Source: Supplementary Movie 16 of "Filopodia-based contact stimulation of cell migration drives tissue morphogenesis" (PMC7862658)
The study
The authors remove developing testes from Drosophila pupae, keep them in organ culture and film the nascent muscle cells (myotubes) that normally move as a group over the testis surface. They use RNAi, inhibitors and laser ablation to test what this movement depends on.

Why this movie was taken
It is part of the tests of Rho-family GTPases. The label reads rac2 RNAi; according to the paper, mef2-Gal4 drives the RNAi and the markers in the myotubes. The same field is shown twice: left, LifeAct-EGFP (filamentous actin); right, mCD8-RFP (cell membrane), both in greyscale. The testis was taken at 33 h after puparium formation and filmed on a spinning disc microscope with a 25x objective, one z-stack every 5 min for 7 h. The printed clock runs from 0 to 420 min. No scale bar is visible in the frames supplied, and the orientation of the testis is not labelled. No control is shown in this movie.

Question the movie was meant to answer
When rac2 is knocked down, what do the shape, protrusions, arrangement and position of the myotubes look like over 7 h?

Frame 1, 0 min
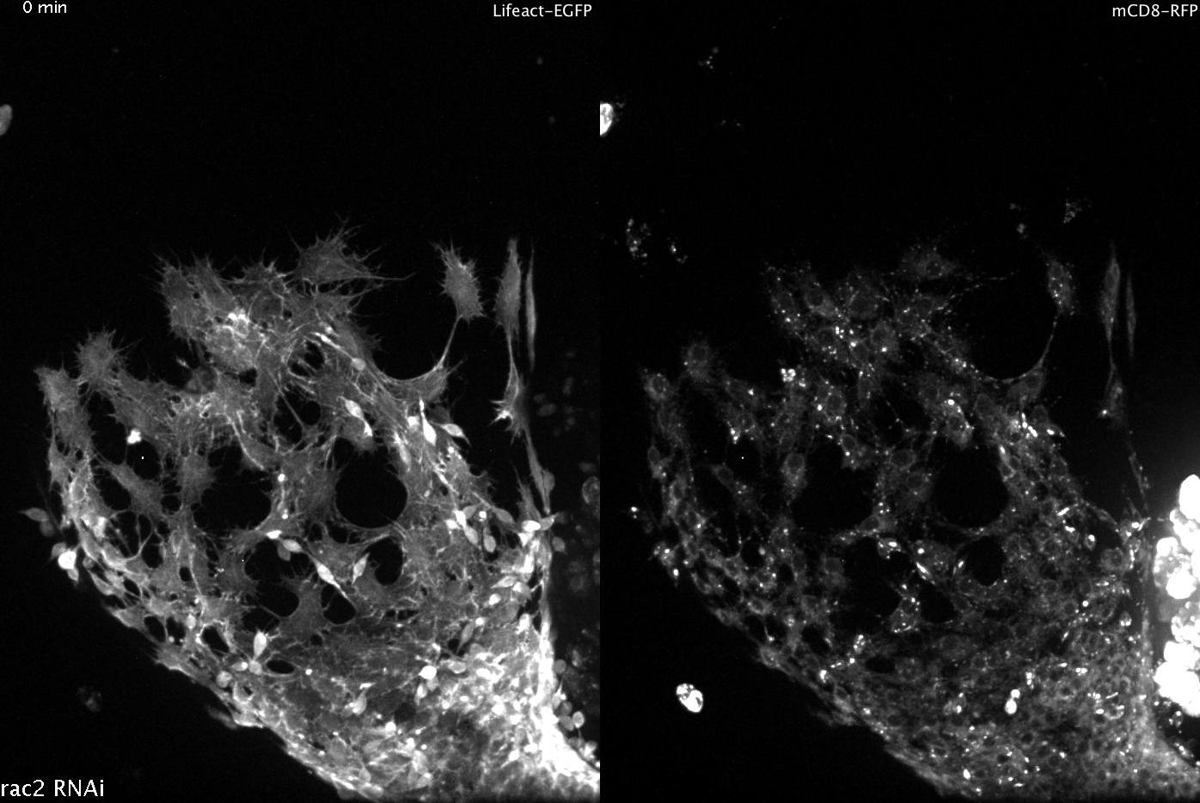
The myotubes are thin, multinucleate muscle precursors that will form the muscle sheath of the adult testis. In normal pupae they spread from the testis base toward its tip as a loose, connected group, crawling with filopodia rather than broad lamellipodia and using contact with neighbours to bias their movement into free space. Rac2 is a Rho-family GTPase that can promote branched actin assembly, so the knockdown asks whether it is needed for protrusion, cohesion and advance.

At the start, the myotubes already cover part of the surface and still make filopodia: LifeAct shows actin-rich spikes bristling from the front cells into uncovered territory. The crowded region opposite this front is presumably the base. Behind the front the sheet is perforated, yet cells stay joined around smooth, rounded gaps, whose concave edges suggest tension. A few myotubes lie ahead at one flank, one still linked to the group by a long, thin strand. Small, bright spindle-shaped or rounded cells among the myotubes may be unfused myoblasts, though the markers cannot establish this. Much mCD8 is punctate, probably in vesicles. Without a control, neither gaps nor strands can yet be attributed to losing Rac2, and one frame cannot show migration.

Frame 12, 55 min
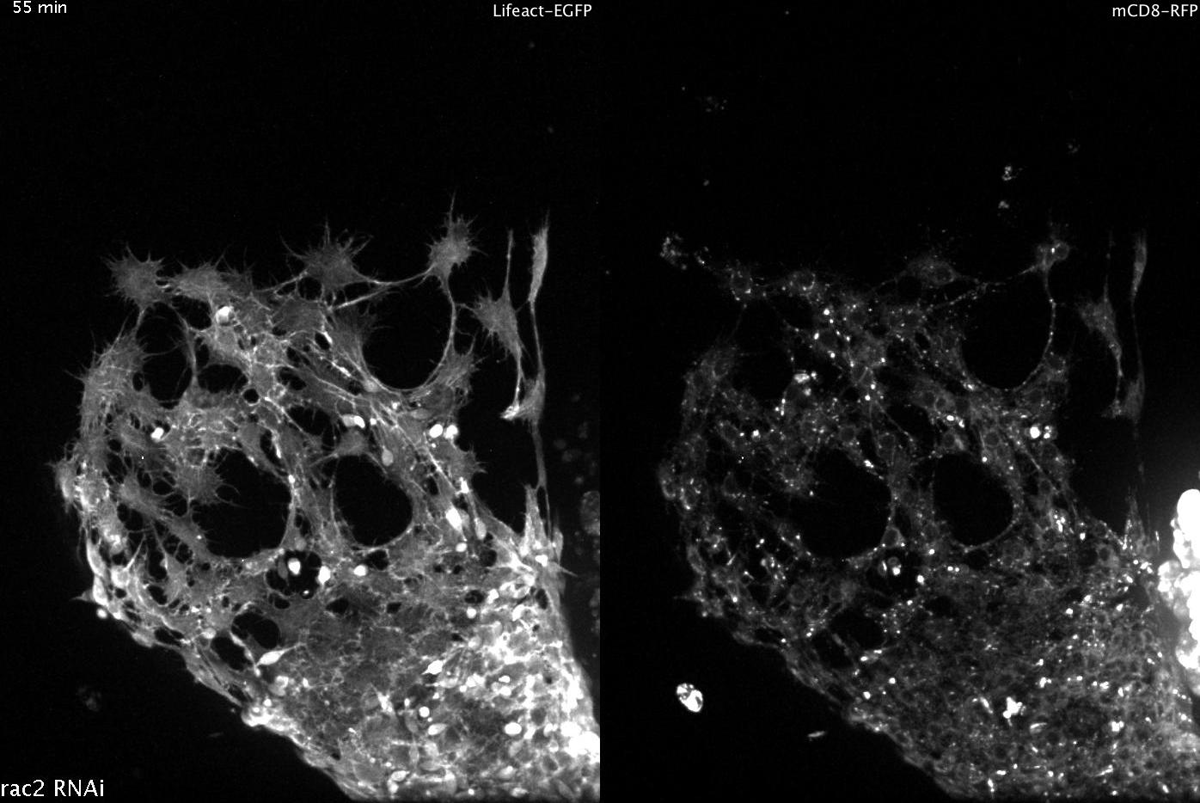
The myotubes stay motile but mainly rearrange as a network: some cells advance or spread sideways while the most advanced central cell barely gains ground. The flank cell on its strand moves forward, and long protrusions from the neighbouring front cell meet it, closing the bay between them into a gap bridged by an actin-rich strand. On the opposite flank, a front cell moves outward yet remains tethered to cells behind, enclosing another gap. Continued filopodia and retained contacts suggest that this knockdown does not abolish either, though its efficiency is unknown.

Gaps have different fates. Toward the base, smaller ones close or shrink as myotubes spread into them, making the sheet more continuous; farther forward, one large gap widens and its neighbour persists. Probably spreading and adhesion win in crowded regions, while tension across sparse cells keeps gaps open.

Several bright spindle-shaped cells round up, perhaps by detachment, division or death; the markers cannot distinguish these.

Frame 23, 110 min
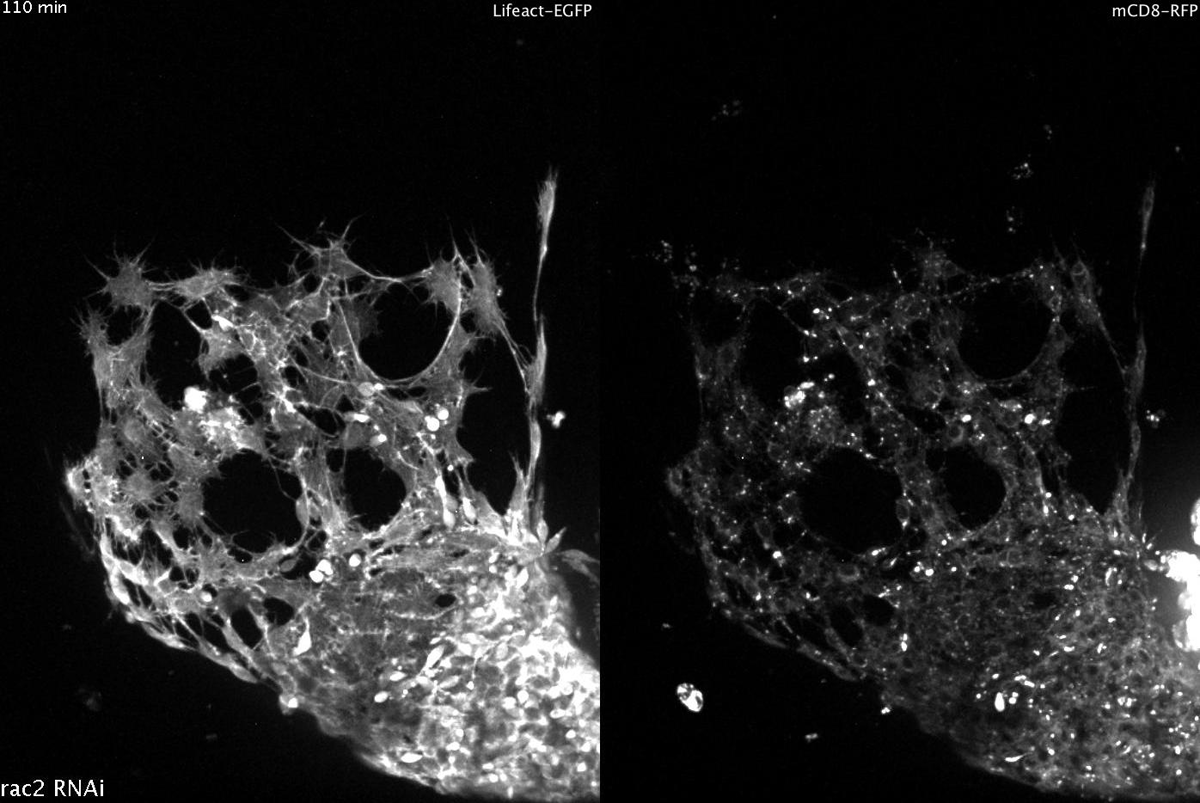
The myotubes keep crawling, but the network largely reshuffles instead of advancing as a front. At the flank, the outermost elongated cell pushes ahead on its strand, and a second cell follows along it, while an inner flank cell moves toward the neighbouring front cell until the two lie together, leaving behind a thin process that breaks into beads. That front cell slips back slightly and the central leader barely shifts, so continued filopodia do not translate into uniform progress.

Coverage is also redistributed. A spiky myotube spreads between the two large central gaps and one of them shrinks, while the small gap holding rounded cells nearly closes. On the opposite side of the front, however, gaps enlarge as cells there narrow. Between about 80 and 85 min, a slender myotube bridging these gaps loses its hold at the forward end and shortens into an intensely LifeAct-rich body, which rounds up beside a spiky actin-rich myotube by about 105 min. So fast a change fits recoil or contractile collapse of a stretched cell, or death. Toward the base at that margin, cells draw into slender parallel strands, probably stretched between adhesions, although a forward shift of the basal tissue may contribute. Contacts mostly hold.

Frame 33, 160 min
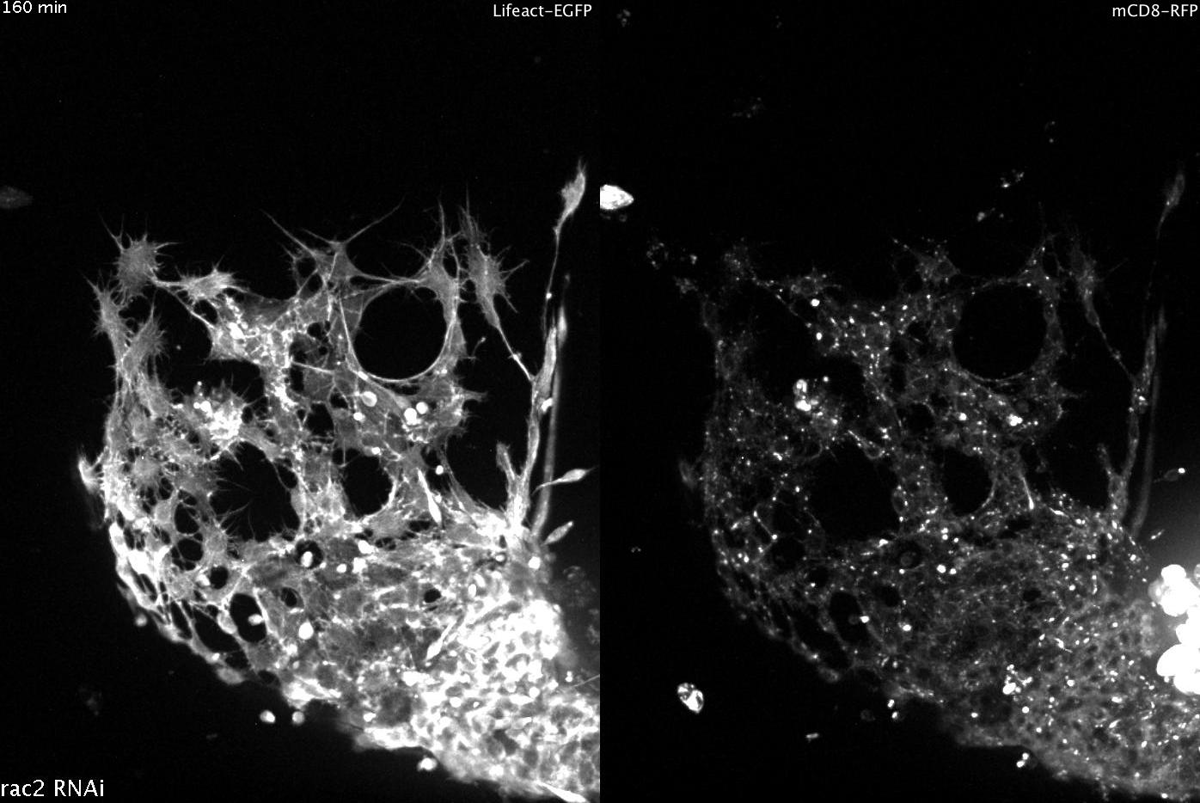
The myotubes stay protrusive and mobile, but their network again remodels without the front advancing evenly. On the side where cells had narrowed, front myotubes edge forward and the gap behind them widens, leaving one leader tied to its neighbour by a thin actin-rich strand. On the other flank, the two front cells that had come together draw apart again: their close contact thins to a few actin-rich bridges and filopodia, while the outer one stays tethered to the flank strand by its tail. Contacts here are therefore remodelled rather than simply kept or lost. The central leader extends long filopodia but hardly moves.

Behind the front, the two central gaps shrink, one with filopodia crossing its edge, while the large forward gap becomes rounder with a smooth actin-lined rim, probably under tension. Near the basal margin, gaps widen among the slender cells.

The spiky myotube beside the collapsed cell still bears filopodia, so it is probably alive. The rounded body itself breaks into smaller pieces and loses most LifeAct signal by about 155 min but stays mCD8-positive, as expected of a dying, fragmenting cell.

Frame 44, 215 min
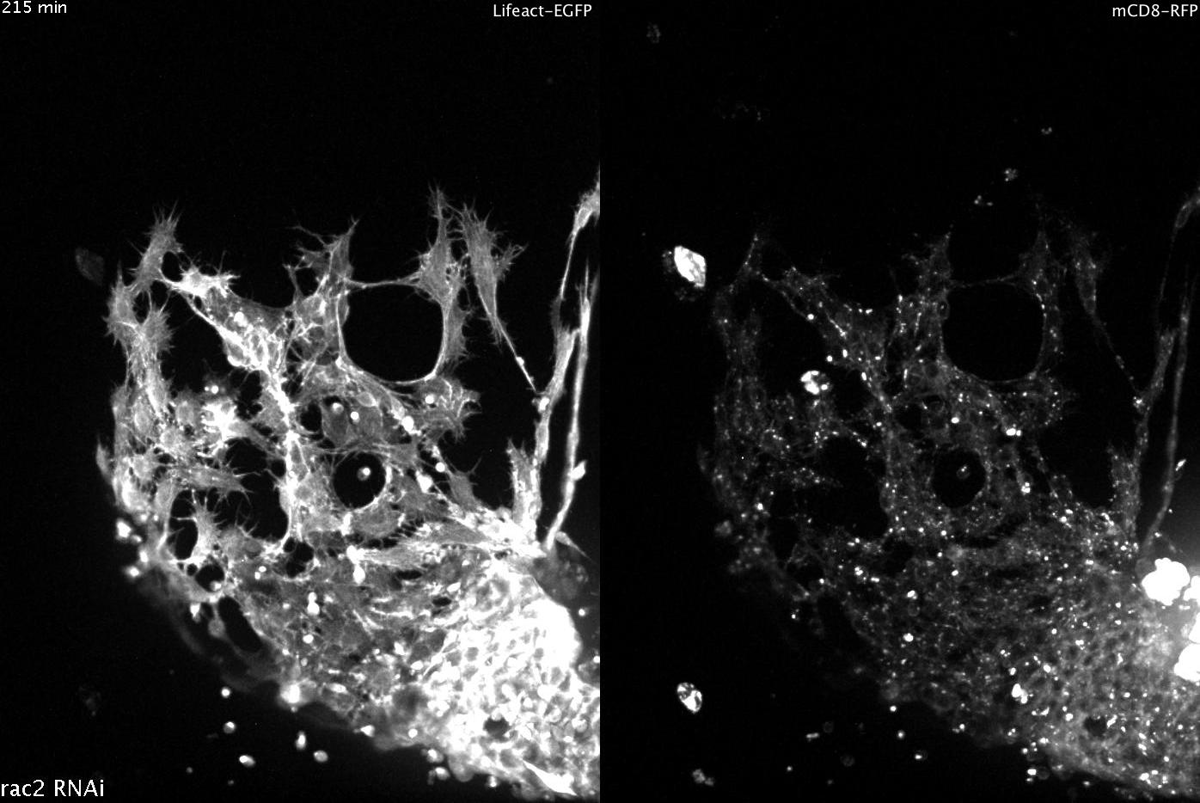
The myotubes still crawl, and now gain modest ground at both sides of the front while the centre lags. The leader on the basal-margin side elongates forward and broadens its contact with its neighbour, where there had been only a thin tether. On the other side, the two front cells extend ahead and come close again at their tips, the outer one still tethered to the flank strand. The central leader instead narrows and loses its longest filopodia, so protrusion is being redistributed.

Behind them, spiky myotubes push into one central gap and partly divide it, and narrow spaces between the central cells fill in. The other central gap barely shrinks but becomes round and actin-rimmed, suggesting tension balanced around its edge; the rounded body appearing inside it from about 195 min is of unknown origin. The large forward gap persists.

Along the basal margin, rounded LifeAct-positive bodies begin to collect in the medium beside the testis, probably cells or fragments shed from the surface. The slender marginal cells there blur and dim as a second flank strand sharpens, so a change in focus may explain part of their change.

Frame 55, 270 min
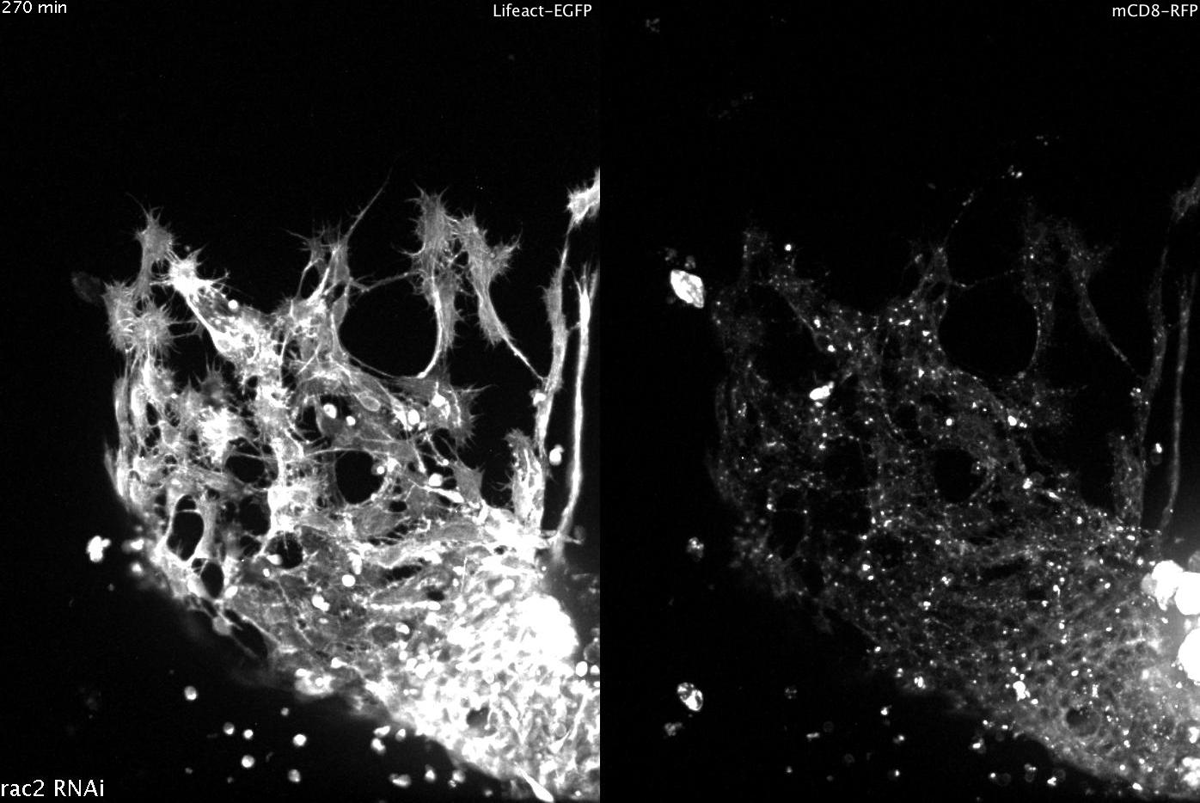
The myotubes now put most of their activity into filling the sheet rather than advancing it. Behind the front on the basal-margin side, spiky cells reach across the gap they had begun to divide until only small openings remain, crossed by fine actin-rich processes. Filopodia-led spreading and contact between cells therefore still work in this knockdown. Closure is not steady, though: a small gap nearer the base first opens wider, then filopodia begin to cross it, probably because cells pulling toward one space stretch another. The round central gap persists, and the rounded body inside it drifts to its rim and stays there, perhaps held by contact with the cells at the edge. More rounded bodies gather outside the basal margin.

At the front, the leaders largely hold position. The two front cells keep touching near their tips, while the outer stays tethered to the flank. The cable across the large gap's leading side thins to a fine strand, perhaps as that contact weakens. Late on, the central leader extends an unusually long, thin process, with beaded mCD8 along it, toward mCD8 puncta that already lay ahead on the uncovered surface; its body does not follow.

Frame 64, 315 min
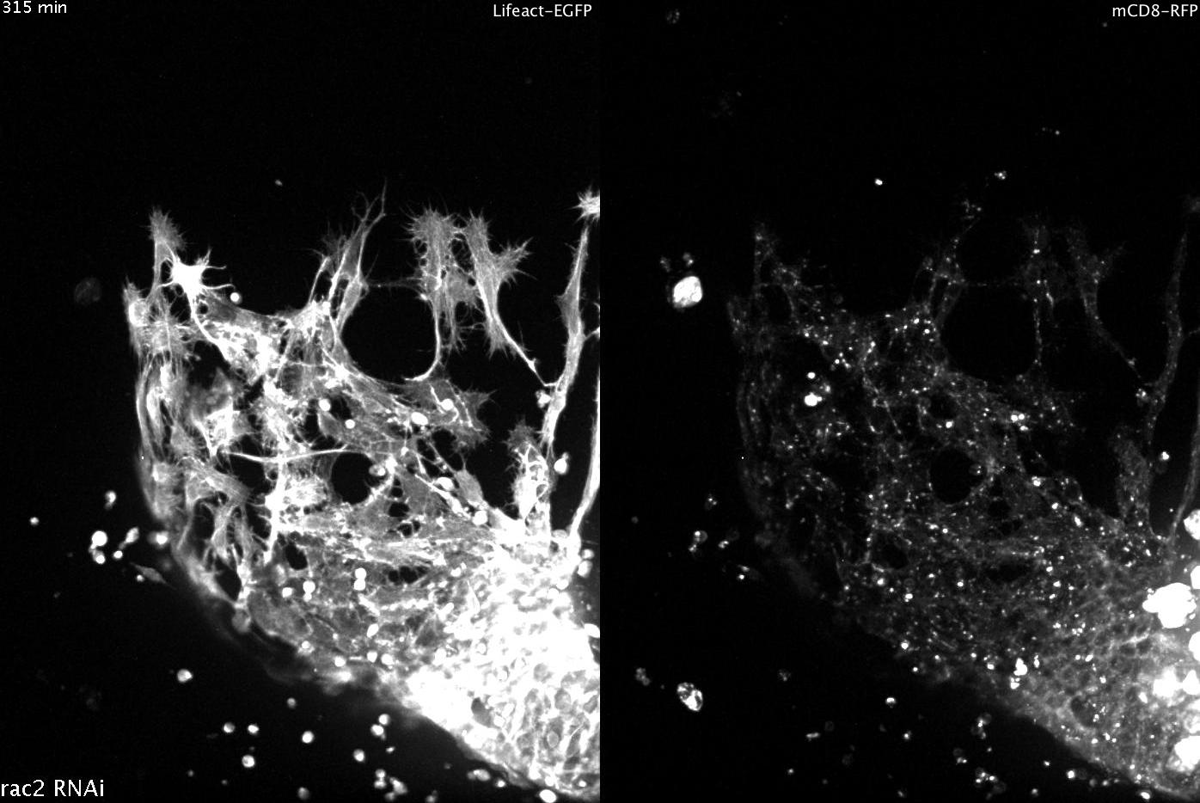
The myotubes keep redistributing tension and coverage, with little gain at the front. The central leader's long process does not last: from about 280 min it withdraws and forks, and one branch turns sideways to touch the inner of the paired front cells at about 295–300 min. That branch lets go by 305 min, ends in a bright bulb and is drawn back, while new slender arms extend again, still short of the first reach. The leader is thus probing and testing a neighbour rather than following a fixed track. The paired front cells stay close, with filopodia between them, but one slips back slightly. The bright leader nearer the basal margin draws its body into a compact, actin-rich star on stretched attachments, probably contracting while still adherent.

Behind the front, a thin strand above the round gap lengthens and thickens into a straight actin-rich cable reaching neighbouring cells, perhaps a protrusion stabilised by contact and pulled taut. The round gap persists and small openings appear beside it, while the small gap toward the base shrinks. The long gaps at the basal margin also narrow as that margin moves inward. The middle of the sheet barely moves, whereas rotation about the long axis would shift it most, so local narrowing or bending of the testis explains this better.

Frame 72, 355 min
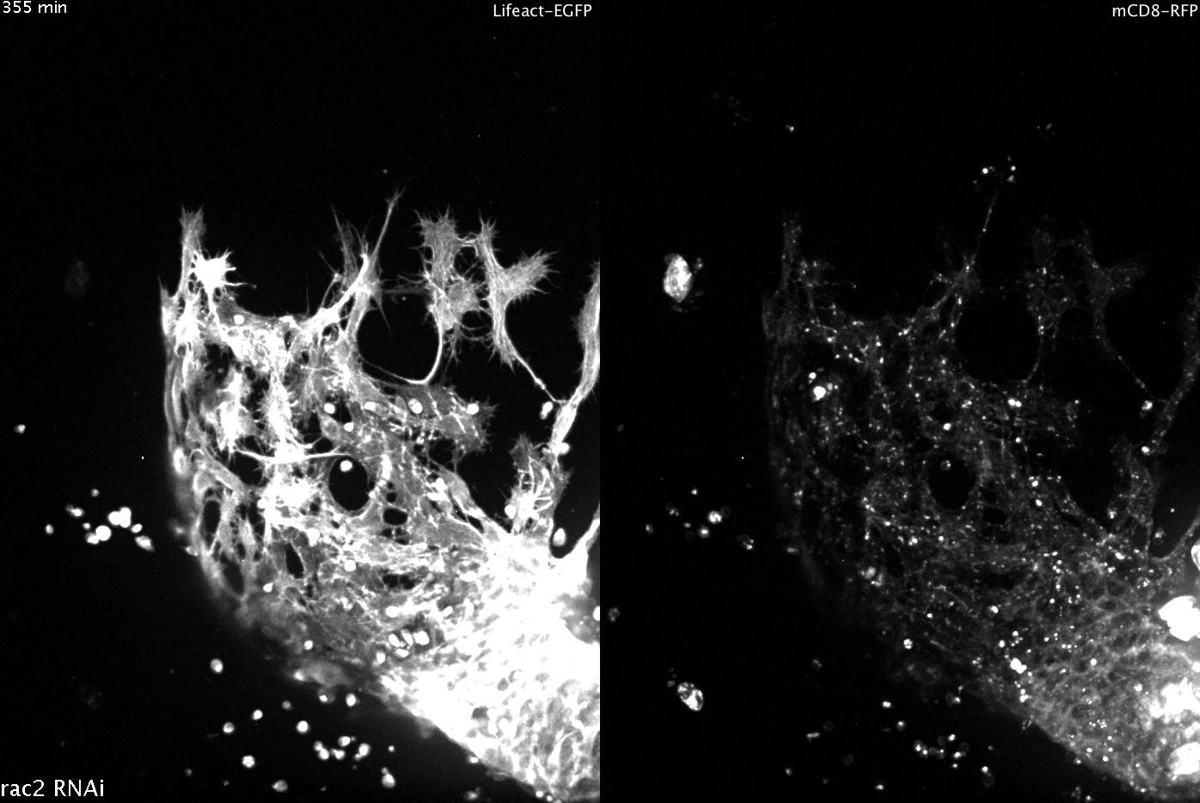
The myotubes stay protrusive and joined, but the front still does not advance as a unit. The central leader draws its slender arms together into one straight, actin-rich process, whose end reaches a cluster of mCD8 puncta. Similar puncta lay ahead of it before the process grew, so they need not be its own membrane. Its tip gains little ground, so the process is probably anchored and under tension rather than pulling the body along quickly. Of the paired front cells, the outer one spreads a spiky arm toward the flank while keeping its tether. Behind the inner one's leading end, a spiky body becomes distinct, with small rounded openings around it; it may be a lobe held between adhesions or an overlapping third myotube. The compact leader remains star-shaped and attached, so its contraction has not detached it.

Behind them, small openings beside the round gap become smooth-rimmed, and the gap toward the base reopens as a slit, reversing its earlier shrinkage. The cable shortens. The rounded body shifts along the round gap's rim. The basal margin keeps moving inward while the middle of the sheet stays almost still, so narrowing or bending of the testis, rather than cell migration, could narrow the gaps there.

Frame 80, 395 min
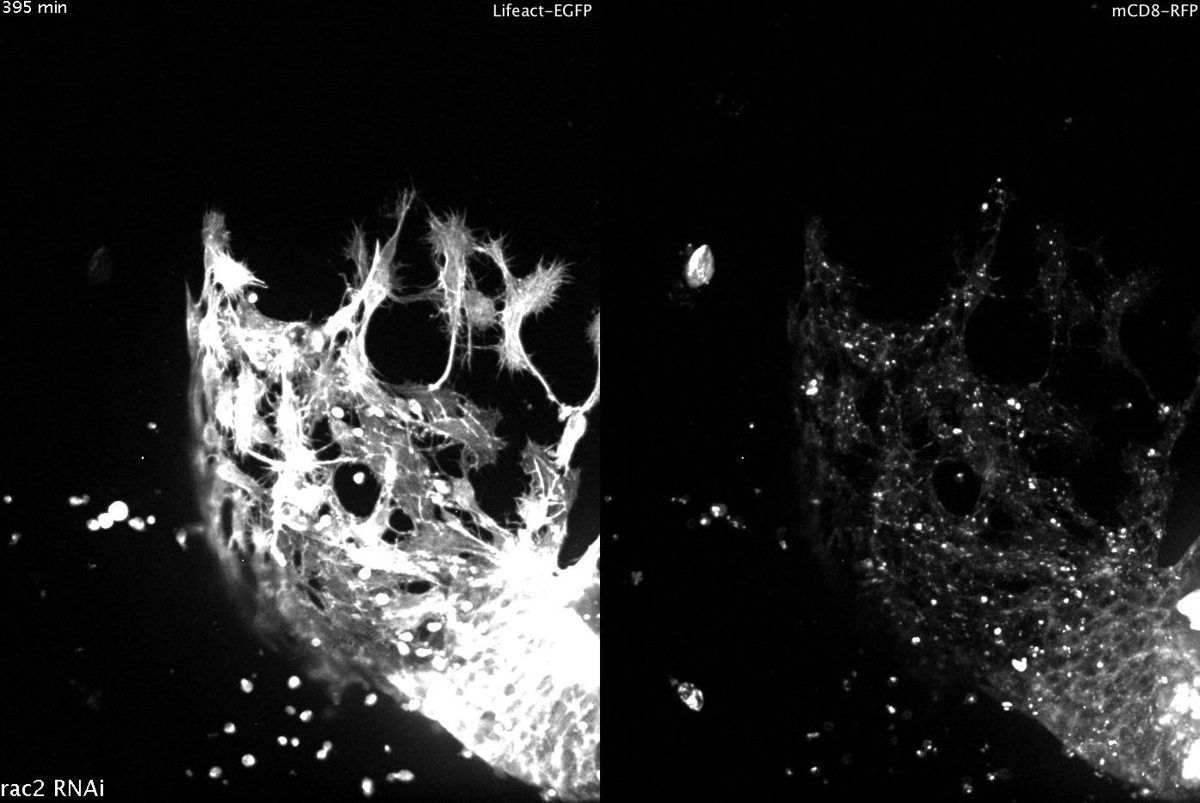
The myotubes keep reshaping within a network that holds together, and the front still gains almost no ground. The central leader's single process thickens as mCD8-marked membrane fills its base and its body moves modestly forward. The tip, though, merely sprouts filopodia in place among the bright puncta around it, so spreading along an anchored process outpaces extension. The compact leader re-expands into a tapered wedge, showing that its contraction was reversible. The inner paired cell narrows and its curved tail straightens into a taut cable. The spiky body between the pair separates more clearly from it, trailing loose fibres and held to the outer cell by thin bridges, which favours a third myotube that had overlapped. The outer cell keeps its flank tether.

Behind them, the basal slit nearly closes while another opens deeper in the sheet. The opening beside the round gap enlarges, with fine processes crossing it late. The round gap persists, its rounded body now away from the rim. The whole tissue shifts somewhat toward the flank, but the basal margin moves farthest, so continued narrowing or bending of the testis probably accounts for the disappearing marginal gaps.

